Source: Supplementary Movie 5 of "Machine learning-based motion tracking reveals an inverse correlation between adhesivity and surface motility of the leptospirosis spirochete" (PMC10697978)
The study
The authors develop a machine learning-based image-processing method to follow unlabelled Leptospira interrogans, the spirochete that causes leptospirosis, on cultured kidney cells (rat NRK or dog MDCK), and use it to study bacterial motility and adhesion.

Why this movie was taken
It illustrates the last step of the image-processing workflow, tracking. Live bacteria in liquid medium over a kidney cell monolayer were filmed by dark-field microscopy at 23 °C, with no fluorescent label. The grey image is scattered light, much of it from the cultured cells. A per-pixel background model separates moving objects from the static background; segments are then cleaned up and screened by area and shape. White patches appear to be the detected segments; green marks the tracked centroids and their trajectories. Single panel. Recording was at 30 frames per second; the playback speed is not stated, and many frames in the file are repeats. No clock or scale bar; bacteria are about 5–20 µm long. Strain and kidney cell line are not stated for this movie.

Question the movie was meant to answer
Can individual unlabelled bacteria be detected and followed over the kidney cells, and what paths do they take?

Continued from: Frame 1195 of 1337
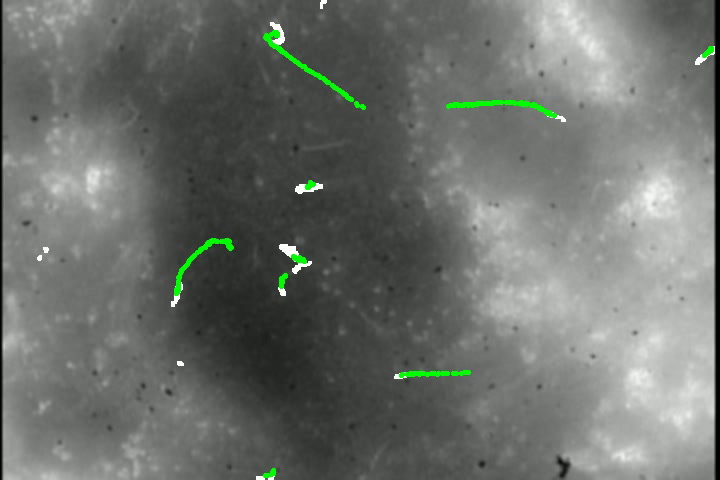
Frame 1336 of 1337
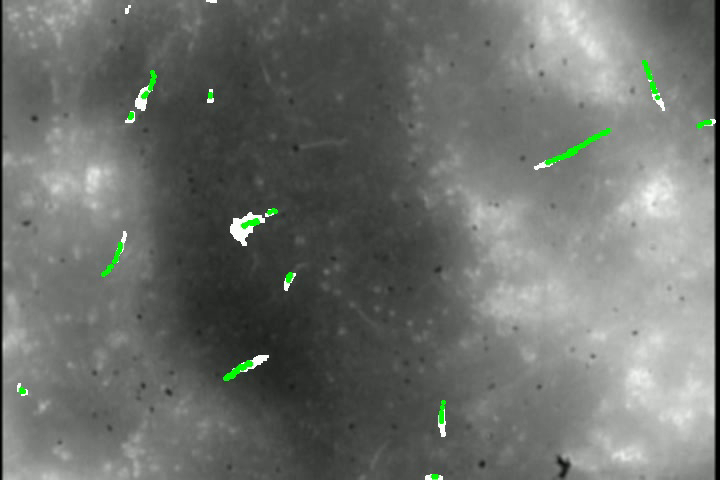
Over the final interval, bacteria keep cycling between holding, crawling and faster travel, and encounters do not reliably trap them. In the weakly scattering area, a body that had held its place crept steadily forward for more than a body length, consistent with surface crawling. A second left the arched patch more slowly, hooked, then met the first in a broad patch; contact or overlap cannot be told apart. The body left behind near the granules crept a little way out and slid back. The hooked bacterium at the upper end lost detection while its curled body stayed faintly visible, so it probably became quiet rather than leaving focus.

Over the strongly scattering cell, an incoming bacterium met a neighbour in a V, and two bodies then left roughly along their original courses, so they most simply passed one another. Below them, the bacterium that had run straight stopped and lay undetected but in place, then backed up slowly and veered off nearly at right angles. A pause followed by reversal is consistent with motor switching.

Several filaments, including the upright one, the resident in its newer place and the one near the lower edge, kept their positions, so quiet adhesion persists to the end.

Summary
*Leptospira interrogans* cycled reversibly between holding, slow crawling and faster travel over the kidney cells. In other work, periplasmic flagella turn the two ends, end-shape switching causes reversals (PMC8837006), and adhesins let the body crawl on surfaces. Times are frame numbers, because playback is unscaled and frames repeat.

By frame 166 one traveller had crossed two held filaments without shifting them, reversed and turned; it hooked and turned again by 250. Long-still bacteria released: the upright filament by 241, one near the upper edge at 262, and the resident at about 305. Each slid off along its own axis. The upright filament returned to nearly the same site several times (295, 412, 595, 757), and the resident returned at about 427 and 745 before moving to a new place by 898. The bacterium released at 262 settled again near 600 and left by 787. Merged patches had broken into individuals by 460. Others settled by the granules (by 343) and near the lower edge (by 691) and stayed to the end. The kidney cells showed no visible response.

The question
The movie answers it partly. Individual unlabelled bacteria can be detected over both weakly and strongly scattering kidney cells, and isolated ones followed for several body lengths. Their paths include nearly straight runs and smooth arcs (97, 1195), sharp turns (166, 250), reversals along the same line (301–412, 715–745) and tangled local trails.

Continuous following of identity is not shown. Tracks restart or end, crossing bodies merge into patches (274, 427), quiet filaments lack segments while still visible, and segments linger over vacated places (322–367). Trajectories alone therefore miss holding bacteria and can suggest ones that are not there. Fast travellers look about as sharp as held filaments, and held filaments slide at a similar pace, about 3 pixels per file frame, so swimming near the surface and fast crawling are not separated. Without a scale, clock or ground truth, absolute speeds, detection rates and adhesion itself remain unmeasured.

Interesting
1. Some bacteria left a site and came back to it along one line (223–295, 388–412, 715–745). Residual tethers, surface texture or regular motor switching could bring them back. Confidence is high for the motion and low for the cause. Tracking many bacteria on cells and on smooth adhesive glass would show whether the host surface sets the return.

2. Releases came with little or no warning: the resident showed no end activity in the frames before sliding at 305, 715 and 886, while the short filament's end kept moving without release. End activity may be neither sufficient nor necessary for release. Confidence is moderate, because the detector misses small motion. High-speed raw imaging with motor mutants and altered adhesin levels would test whether torque or loosening grip comes first.

3. Passing bacteria crossed held ones without dislodging them (85, 115, 289), and crossing pairs separated. Contact between bacteria may be weak compared with their grip on the cell, or they may pass at slightly different heights. Confidence is moderate. Sparse, two-colour bacteria tracked in three dimensions would tell these apart.

